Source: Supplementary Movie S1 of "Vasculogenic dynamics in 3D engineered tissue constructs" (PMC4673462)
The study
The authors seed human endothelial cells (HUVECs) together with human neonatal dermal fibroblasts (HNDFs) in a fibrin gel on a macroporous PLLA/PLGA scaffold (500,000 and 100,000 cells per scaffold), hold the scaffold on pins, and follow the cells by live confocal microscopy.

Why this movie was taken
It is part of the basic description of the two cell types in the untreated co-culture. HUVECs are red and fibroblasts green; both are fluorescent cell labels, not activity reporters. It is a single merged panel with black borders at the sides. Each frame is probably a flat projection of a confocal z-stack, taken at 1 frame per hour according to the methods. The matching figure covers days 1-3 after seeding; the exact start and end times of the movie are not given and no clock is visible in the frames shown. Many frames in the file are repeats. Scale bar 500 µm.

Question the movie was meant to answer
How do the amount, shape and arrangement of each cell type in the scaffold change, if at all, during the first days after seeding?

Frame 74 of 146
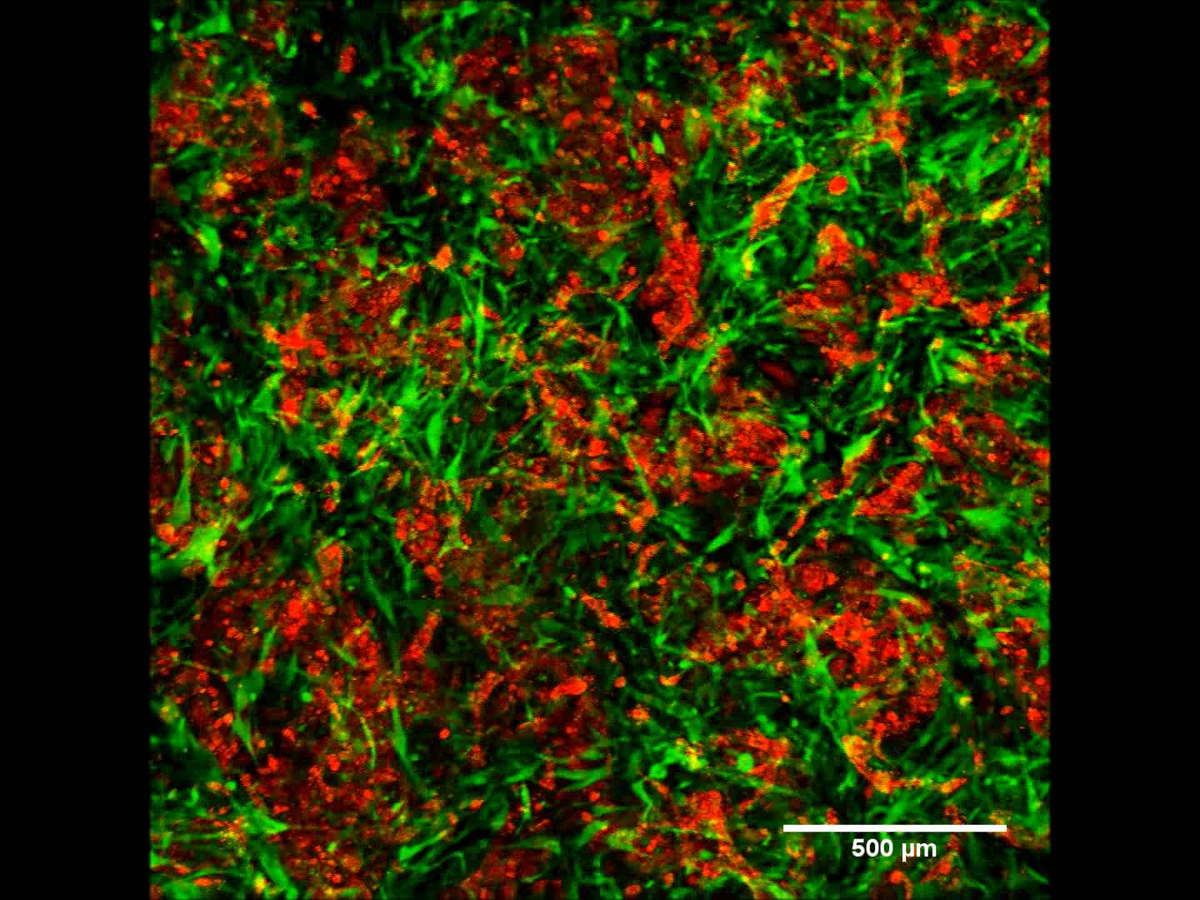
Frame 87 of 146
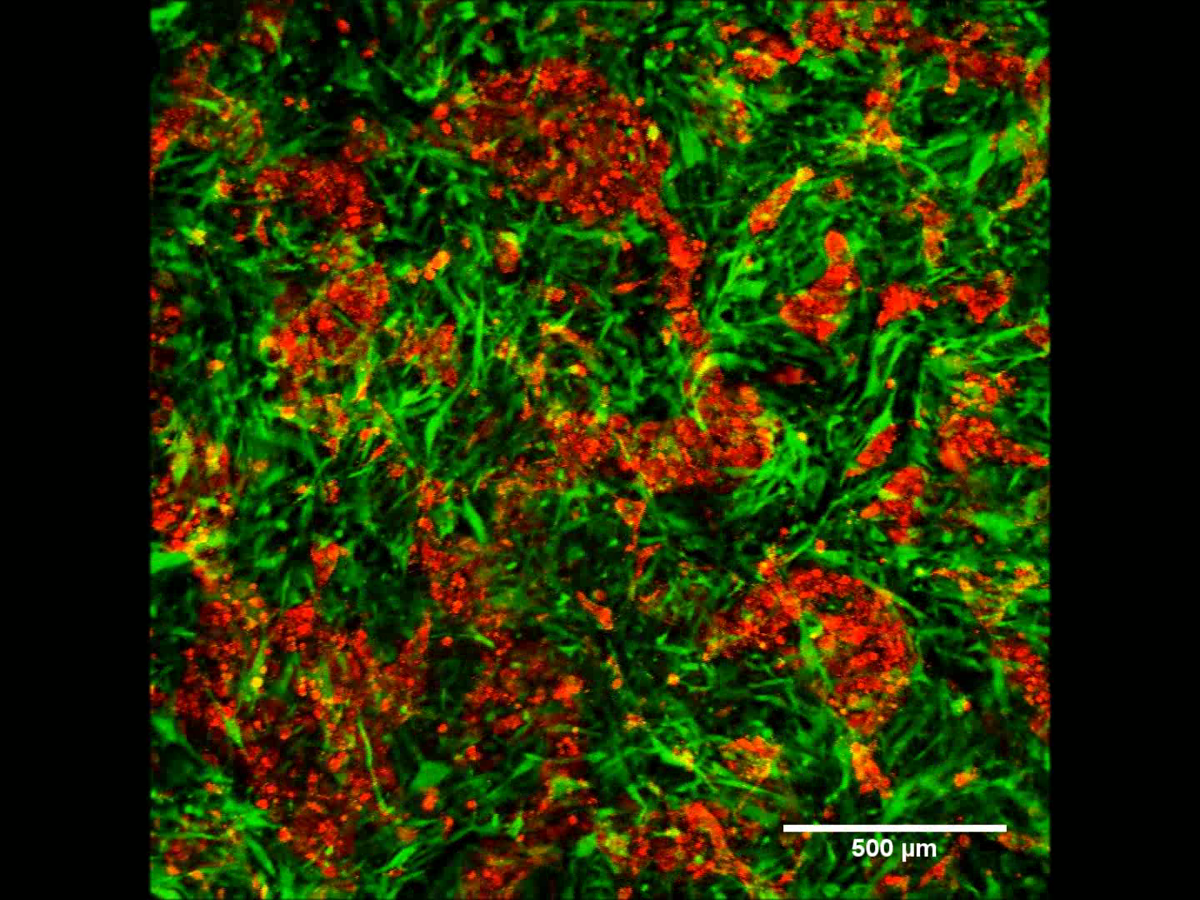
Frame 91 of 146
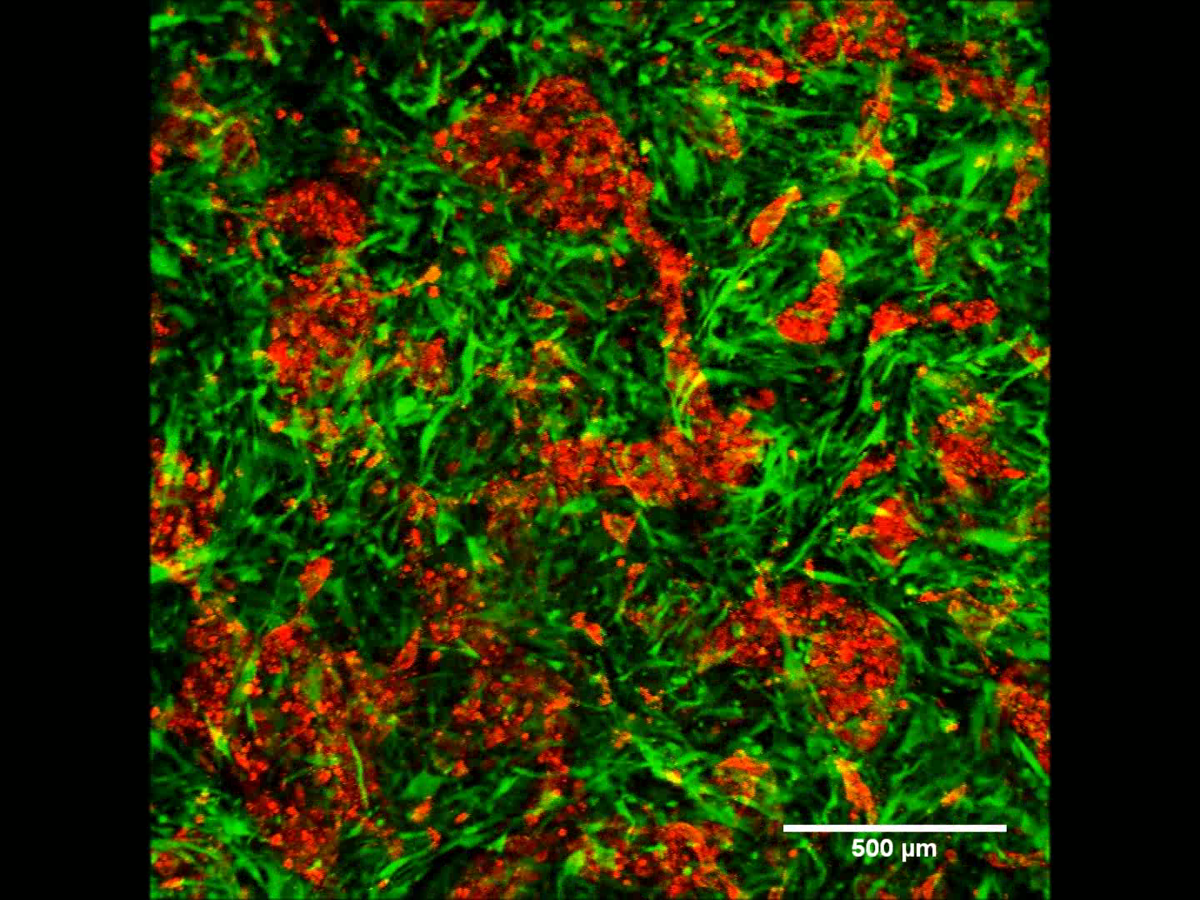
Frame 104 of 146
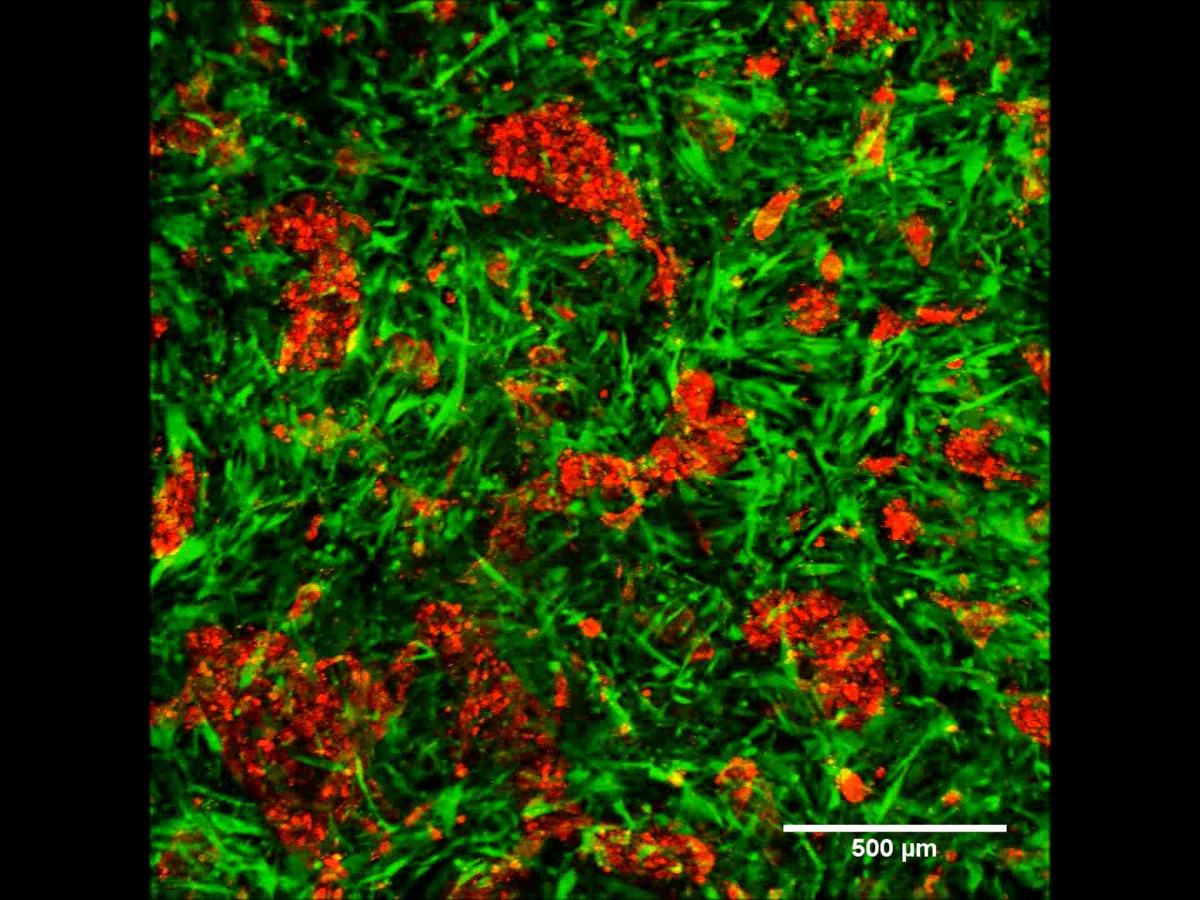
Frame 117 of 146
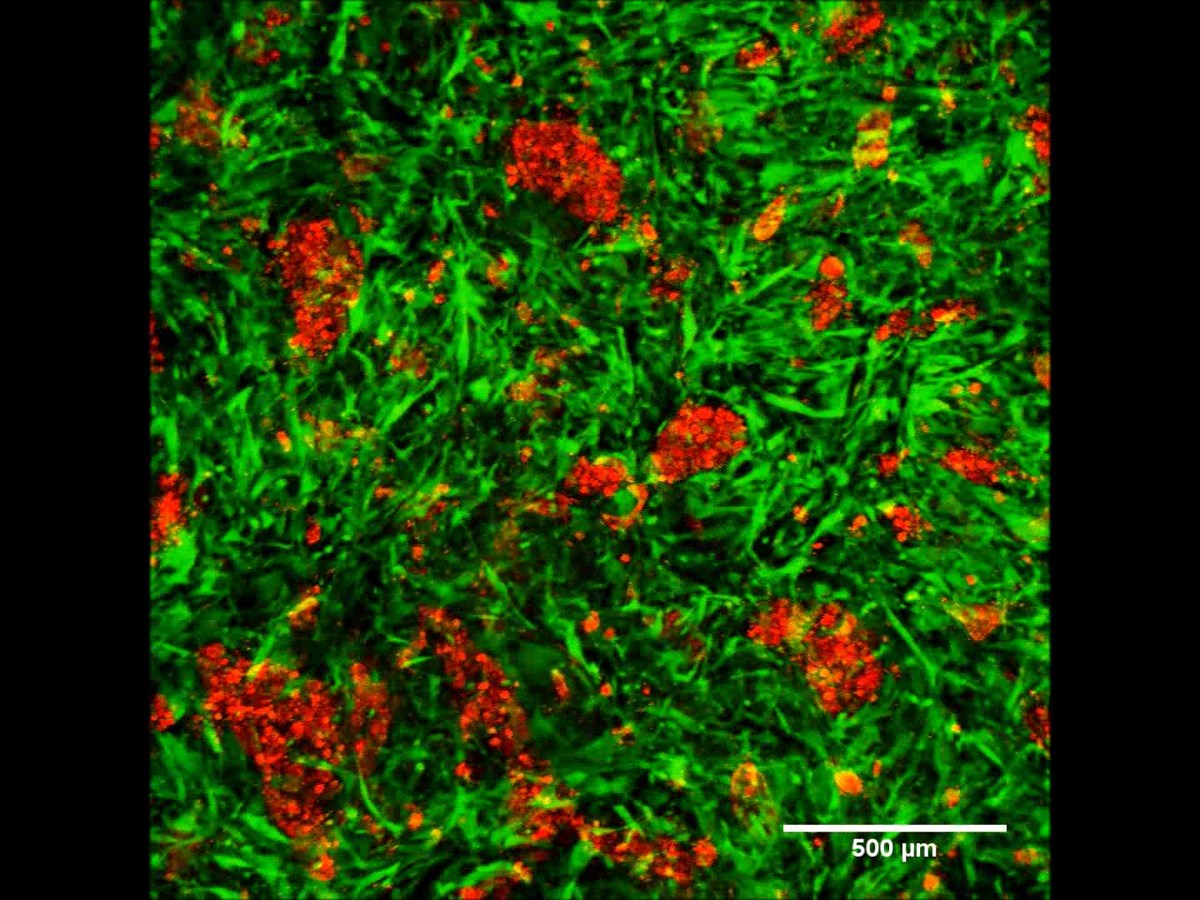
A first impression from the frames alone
The bridge breaks just above a curved band of fibroblast processes that crosses its base. Seen: from about frame 79 fibroblast processes collect at the lower tip of the column. By frames 87-99 they form a curved band, then a few parallel oblique stripes overlying the bridge base. The narrowest part of the bridge at frame 99 lies just above these stripes. By frame 103 the gap is there, and the stripes are almost gone. Inference: the fibroblasts may have gripped or cinched the cord, or stiffened its base so that strain concentrated at the boundary. That would make the break a heterotypic mechanical event and not only HUVEC retraction. Known: fibroblasts contract fibrin, and mural cells can constrict vessels. Against: this is probably a projection, so the band may lie above or below the cord, and this is one event.

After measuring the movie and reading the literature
Endothelial bridge snaps beside, not under, fibroblast band
In one event, a strand joining two clusters of blood-vessel cells thinned and broke just above a place where fibroblasts overlap its foot, but the overlapped part did not steadily narrow, and other separations in the movie were no closer to fibroblast overlaps than chance, so there is no good evidence that fibroblasts caused the break.

The tests that would decide cause cannot be run here: there are no z-sections, no force readout and no fibroblast-specific perturbation. What follows concerns one bridge and one break.

As endothelial cells draw into clusters, a strand briefly joins an upper cluster to a central island and then breaks. The first reader noticed fibroblast processes across its foot and asked whether they gripped or stiffened it.

The picture is real. Only 34 of 146 frames are distinct, so the event spans seven time points. At 79-83 a fibroblast bundle lies at the weak joint; at 87-91 a curved process crosses the base; at 96 it appears as oblique stripes. The strand is continuous from 87 to 97, a repeat of 96, and open at 100, when the stripes are gone. The field jumps between 87 and 91, but not at the break.

The mechanism does not follow. If the band cinched the cord, tissue beneath it should narrow with time. The base stays 37-43 pixels wide while the waist above thins from 32 to 24, 15, 10 and 4. Cut along the stripes, the cord is at its widest under them. Two measurements go the other way: horizontal cuts show a shallow dip at the stripes (30 pixels against about 40), and there is a notch just below. Some indentation is possible, but the strand failed 32-36 pixels away from the nearest bright overlap.

Is that nearness remarkable? For tissue of that width, the distance is ordinary (percentile 0.31-0.53). Seventeen of 24 detected separations lie within 40 pixels of a bright overlap, against 14 expected; with a stricter cut, 11 against 9.9. Mean green at the necks is near chance (0.53-0.58), although the brightest pixel near this neck is moderately high (0.76-0.86). The method can detect a case: it flags the later split of the central island, visibly crossed by a fibroblast, at 0.97-0.99. The 24 include weak early events, so a modest effect could be missed.

After the break, a fibroblast strand fills the vacated track. Depth is undecided.

The paper reports clustering and fibroblast growth. Figure 1B shows this field before the bridge closes and after it breaks, not the event. Green cells in Figures 2 and 5 are endothelial, and the two other movies opened show no fibroblasts. Fibroblast-free cultures stay dispersed, which bears on clustering, not on this break.

The nearest paper opened shows contractile fibroblast loops folding mammary epithelium; thin-then-detach is known from vessel pruning. Thinning of a transient bridge during compaction is the economical account. Local pinning by the band remains possible but unsupported.

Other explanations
1. Cinching at the band: about 6%. For: oblique stripes, shallow dip at 96/97 (30-31 px against 40-43); fibroblast loops fold mammary epithelium (PMC10805323). Against: the base does not narrow over time, is widest along the stripes, and the break is 32-36 px away.
2. Band pins or stiffens the foot, strain concentrates beyond it: about 12%. For: break near the edge, base width held, stripes lost at the break step. Against: a long waist thins, and proximity at the 24 separations is near chance. No force or depth data; not excluded.
3. Fibroblasts wedge in and displace HUVECs as the waist empties: about 6%. For: a vertical strand occupies the track by 104-109. Against: it is strongest after the gap opens; order within a time step is unresolved.
4. Stage, focus or media change causes the break: about 4%. There is a rigid shift at 87->91, but not at 96->100.
Projection coincidence, with band and cord at different depths, fits the main explanation and cannot be decided: red is not dimmed under the stripes (184 against 177), and red/green correlation is ordinary (0.23 against a median of 0.24).

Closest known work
Nearest: PMC10805323 (passages read): fibroblasts form contractile loops round mammary epithelial necks and fold them; myosin or ROCK inhibition stops branching. Same: fibroblasts across a neck. Differs: encirclement and perturbation shown, epithelial, folds rather than severs. Left as new here: only the sighting of one endothelial bridge breaking beside a fibroblast overlap, without a mechanism.
PMC4401649 (passages read): zebrafish vessel pruning, cells leave a bridging segment until the last contact resolves. Same thin-then-detach sequence; differs in being lumenised vessels in vivo.
PMC4673462 (opened; source): clustering and cluster thinning, not bridge rupture.
PMC6315484 (passages read): ECs form foci in MSC spheroids; no EC organisation with dermal fibroblasts; no bridge breaks in the passages read.
PMC6327038 (abstract only): cell forces and matrix in EC network assembly.

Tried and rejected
Red dimming under the stripes as a depth cue: none, undecided. Green enrichment at necks: chance on average; the measure does detect the visibly crossed central-island neck (649,481) (0.97-0.99, overlap distance 0 px). At threshold 75, 3 of 24 necks reach percentile 0.95 or more: that one plus two early ones at (931,275) and (859,735) whose separations were not checked by eye. The detector includes weak early mergers and splits, and sets at different thresholds overlap, so 24 is not 24 independent bridges. Late separations only (frame 91 on): 10 of 16 against 9.3, or 7 of 16 against 6.6. Break as a display artefact: no shift or sharpness change. S2 and S5 have no fibroblast channel.

